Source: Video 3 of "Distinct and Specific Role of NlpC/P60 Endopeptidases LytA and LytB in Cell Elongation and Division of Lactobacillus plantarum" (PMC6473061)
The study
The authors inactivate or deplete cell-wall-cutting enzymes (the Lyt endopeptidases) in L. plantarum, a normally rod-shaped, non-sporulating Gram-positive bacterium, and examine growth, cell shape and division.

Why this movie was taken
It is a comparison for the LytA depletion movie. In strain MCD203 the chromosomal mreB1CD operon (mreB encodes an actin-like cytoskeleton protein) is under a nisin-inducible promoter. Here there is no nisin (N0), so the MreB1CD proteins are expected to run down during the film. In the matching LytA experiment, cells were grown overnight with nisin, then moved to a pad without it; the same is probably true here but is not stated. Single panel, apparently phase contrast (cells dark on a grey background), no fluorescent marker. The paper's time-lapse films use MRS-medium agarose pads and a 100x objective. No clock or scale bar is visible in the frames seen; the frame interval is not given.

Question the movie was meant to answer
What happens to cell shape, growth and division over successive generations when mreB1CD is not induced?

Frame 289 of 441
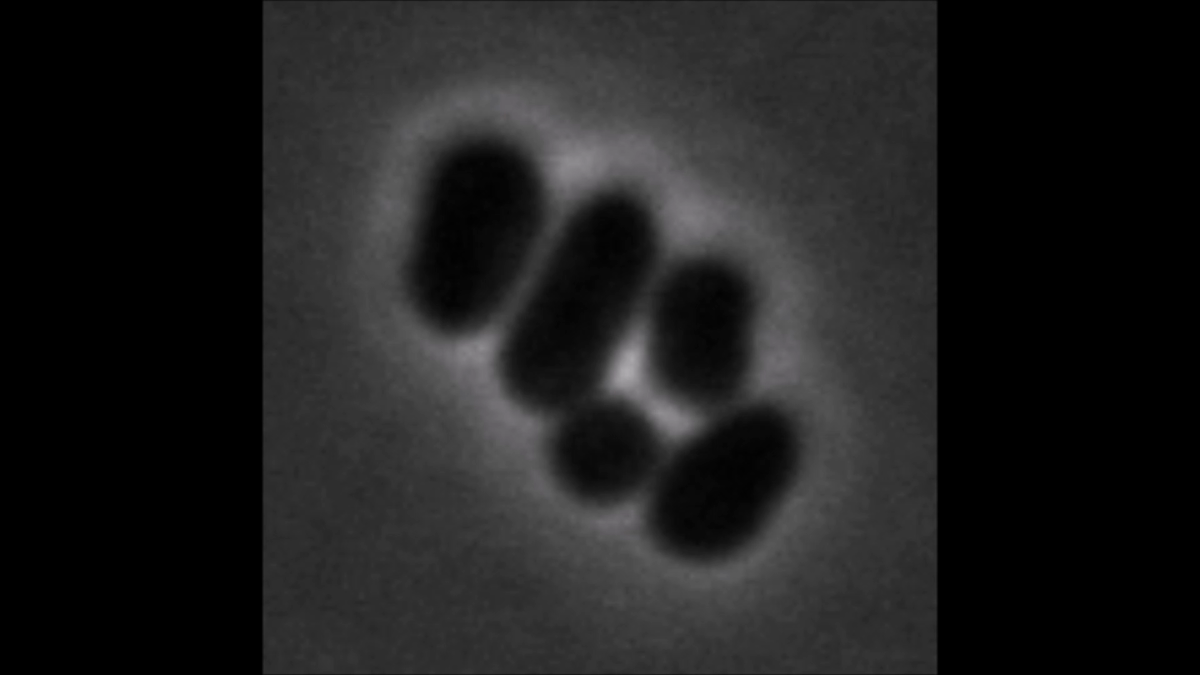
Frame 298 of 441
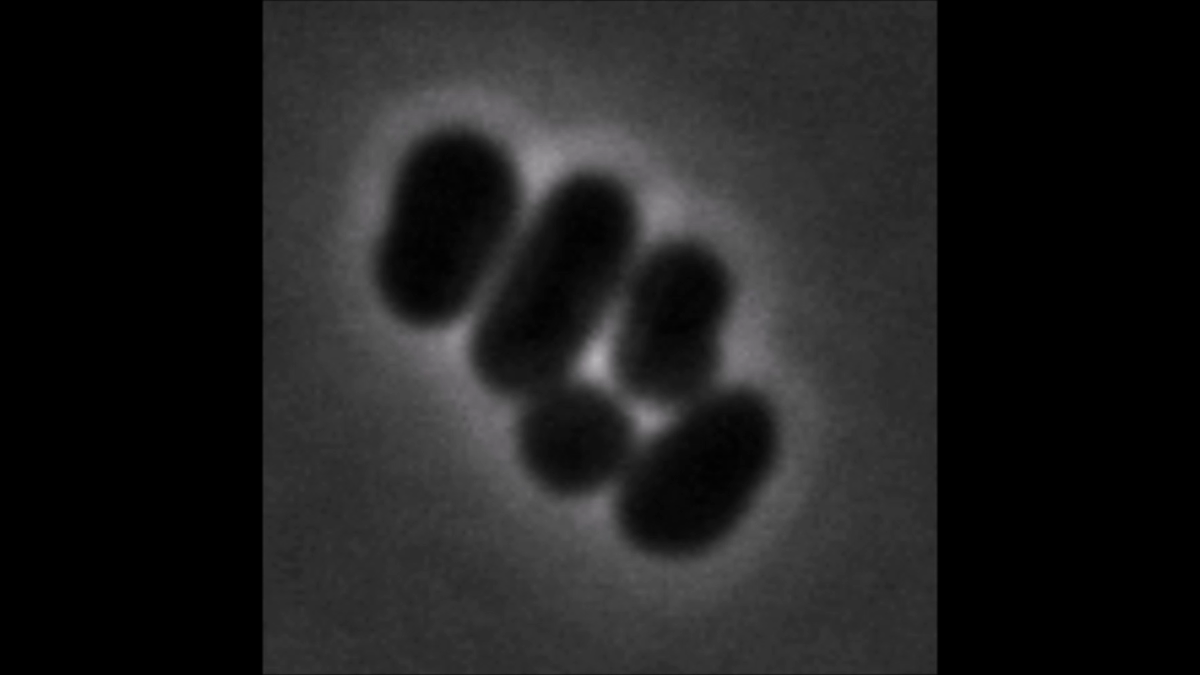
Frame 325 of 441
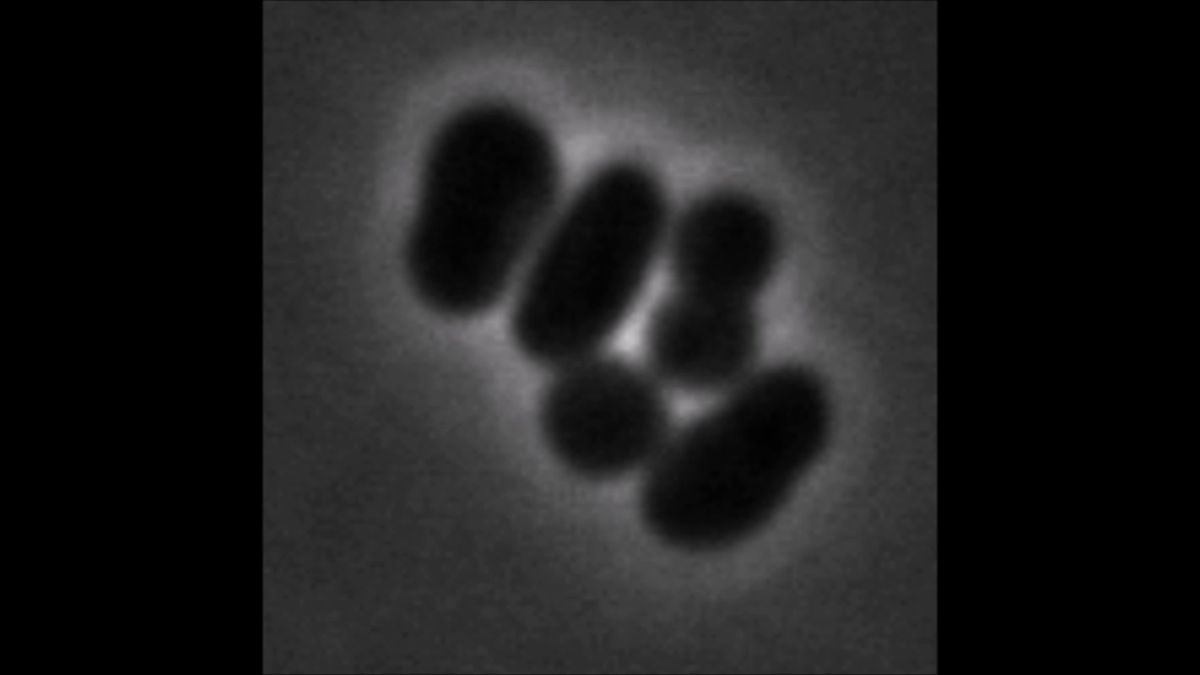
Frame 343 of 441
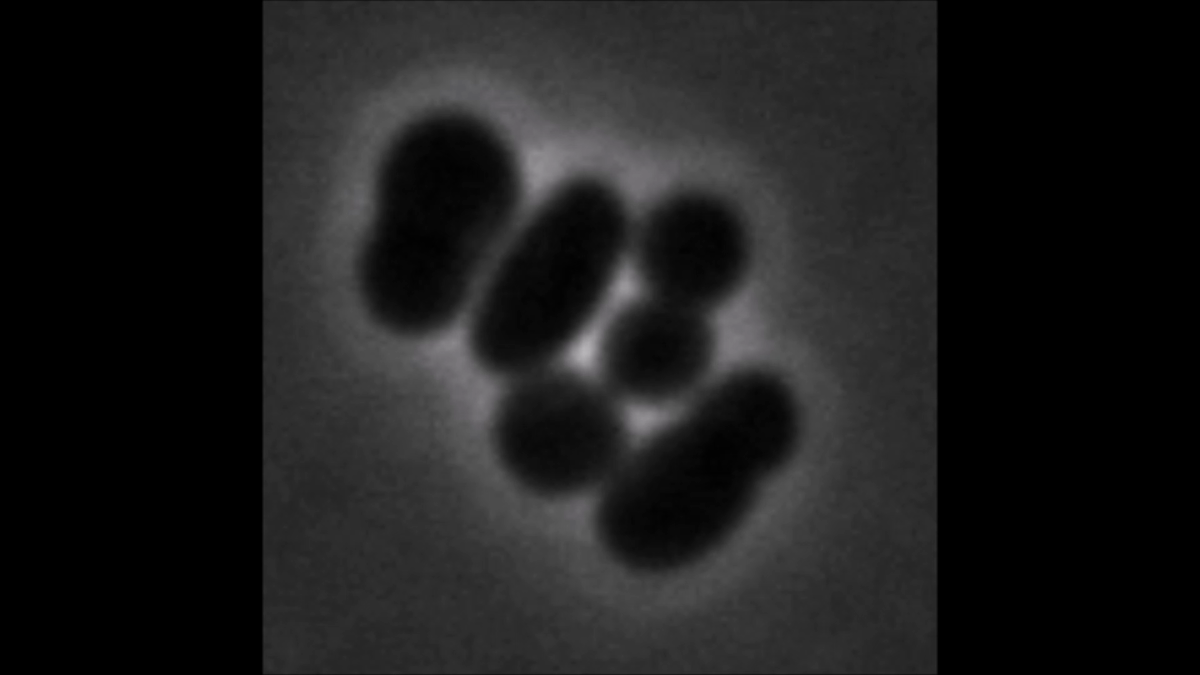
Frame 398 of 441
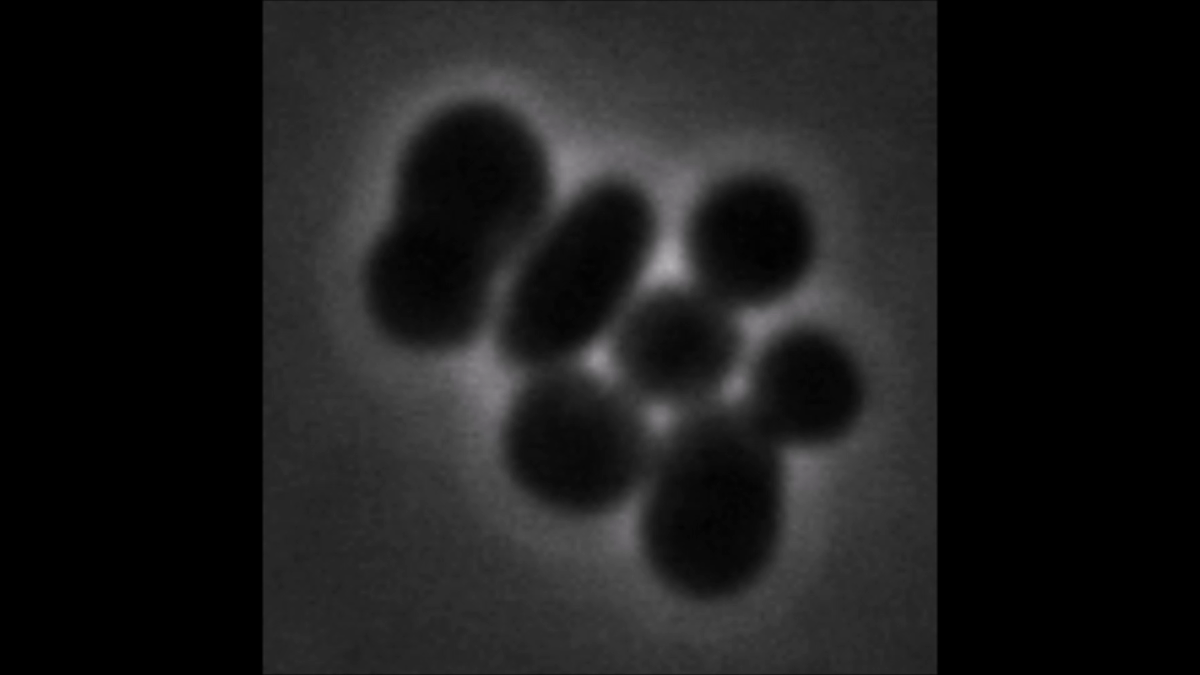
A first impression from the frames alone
The only cell that stops growing is the only one that stays a rod. Seen: after about frame 298 the inner rod no longer lengthens, shows no new waist and keeps near-straight sides, while every growing relative becomes round, egg-shaped or bulged. Its own sibling sphere, from the same septum, keeps enlarging. The cells share age, medium and ancestry, so this is an accidental internal control. Inference: without nisin, rod shape is lost only as new, poorly guided wall replaces old wall, and the existing cylinder does not relax by itself. Why this cell stopped is unexplained. Its arrest follows a very unequal division, so chromosome damage or mis-segregation is possible but untested.

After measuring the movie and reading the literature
One arrested cell stays rod-shaped among growing relatives
In one microcolony running out of the shape protein MreB, one of five followed cell lines stopped growing after a lopsided division and kept a rod outline for about 75 minutes while the other four ended up round or swollen, but why it stopped, and whether stopping is what kept it a rod, was not tested.

What cannot be tested comes first: the film has no marker for viability, DNA, wall insertion or MreB level, and no other film of the paper depletes MreB. Every statement rests on one arrested cell among five lineages.

The film shows a Lactobacillus plantarum microcolony in which mreB1CD is not induced. Its 441 frames hold 49 distinct images, 5 minutes apart according to Supplementary Fig. 6. The arrest is real. From frame 302, for about 75 minutes, the inner rod gains no area and makes no waist, whereas the other four lineages, measured in the same way, grow by 3-4% per image. The rod does not widen. By the end, four of four growing lineages are round, egg-shaped or swollen.

The rod probably also shrinks a little. From frame 320 its length falls by 4-11% and its area by about 14-16% at four fixed thresholds. This is weaker than the arrest: some images are soft, some pole fits failed, and the darkest threshold shows no loss relative to frame 302. The interior stays dark, with no sign of lysis.

Two parts of the first reader's description need narrowing. First, two of the four growing lineages lengthened as rods of nearly constant width for 45-60 minutes before they widened. Second, other cells paused: the upper-right cell was nearly flat in area while it formed a waist, and the sibling sphere was nearly flat until about frame 320. The rod's own outline also lost a bulge before frame 302.

The idea that rod shape is lost through new, poorly guided wall therefore gets partial support. It fits the late part of the film, and the one arrested cylinder did not widen. It is not demonstrated: residual MreB could explain the late widening, and the rod may differ from its relatives in viability, crowding and origin. My preferred reading is that it was damaged around a very unequal division and kept its shape because it added little wall; the damage is inferred.

The nearest paper opened, on Bacillus subtilis, describes growth arrest, rounding, rods that persist when MreC and MreD are kept, and segregation defects on depletion. Another ties deformation of mreB-null cells to wall hydrolases. The source paper reports only spherical cells, although its Supplementary Fig. 6 shows the rod. Small non-growing cells are reported there for the lytB mutant, where they lyse. What remains new is one followed cell: a single case of a familiar kind, of low interest until more lineages are tracked with labels.

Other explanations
(a) The first reader's causal reading, that shape is lost only through new unguided wall (about 50%, compatible with the best explanation). For: 1 of 1 arrested cylinder did not widen; 4 of 4 growing lineages did in the end. Against: one cell, not a matched control, and 2 of 4 growing lineages kept width for 45-60 min.
(b) Residual MreB unevenly inherited (about 20% as the reason for the rod shape): fits cells that grew as rods; does not explain arrest; unmeasured.
(c) Confinement between neighbours (about 15% as cause of arrest): for, contact on both sides and spindle outline; against, area already near flat at f239-266 and the crowded sibling grows later.
(d) Tilt or defocus as the source of apparent shortening (about 20%): for, soft f311 and f419 and failed pole fits; against, most pole edges sharp and gradual change.
(e) Threshold or halo artefact: about 20% for the shrinkage, under 5% for the lack of growth, since relatives grow under the same measure. Falling background would inflate fixed-threshold area, so it biases against shrinkage.
(f) Chromosome mis-segregation upstream of the arrest (about 30%): MreB depletion gives segregation defects in B. subtilis (PMC555950); no DNA label here.

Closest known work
Nearest opened: PMC555950 (passages). B. subtilis MreBCD depletion gives round cells and growth arrest after 4-5 doublings; MreB depletion with MreCD kept gives enlarged, still mostly rod-shaped cells, growth arrest and segregation defects. Same: depletion, arrest, mixed shapes. Differs: populations, other species. Left as new: one L. plantarum cell followed from an unequal division into arrest as a rod beside four growing lineages.
PMC6473061 (source, opened in passages): same film; rounding reported, arrested rod not.
PMC8782873 (opened in passages): mreB-null deformation depends on wall hydrolases and Mg2+ keeps rods. Same: shape loss needs wall turnover. Differs: growing B. subtilis cells.
PMC5854468 and PMC10350831: abstract openings only, background.
Searches (titles and abstracts only) did not find a direct test of whether arrested MreB-deficient cells stay rods; this is not evidence that none exists.

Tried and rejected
Nine-fold frame repeats removed. Relative-threshold watershed split or under-filled crowded cells, so fixed thresholds and length profiles were added. My earlier figure of 15% shortening and 20-29% area loss from f302 is withdrawn as the main estimate, because f302 has an uncertain pole and f311 is soft; the f320 baseline gives 4-11% and about 14-16%. Early narrowing of the rod is not claimed (halo effects). Axis fits that ran into the sibling were ignored (f239-293, f365, f392). 'Lysis excluded' is weakened to 'no sign of lysis'. No control film has an arrested MreB-depleted rod.

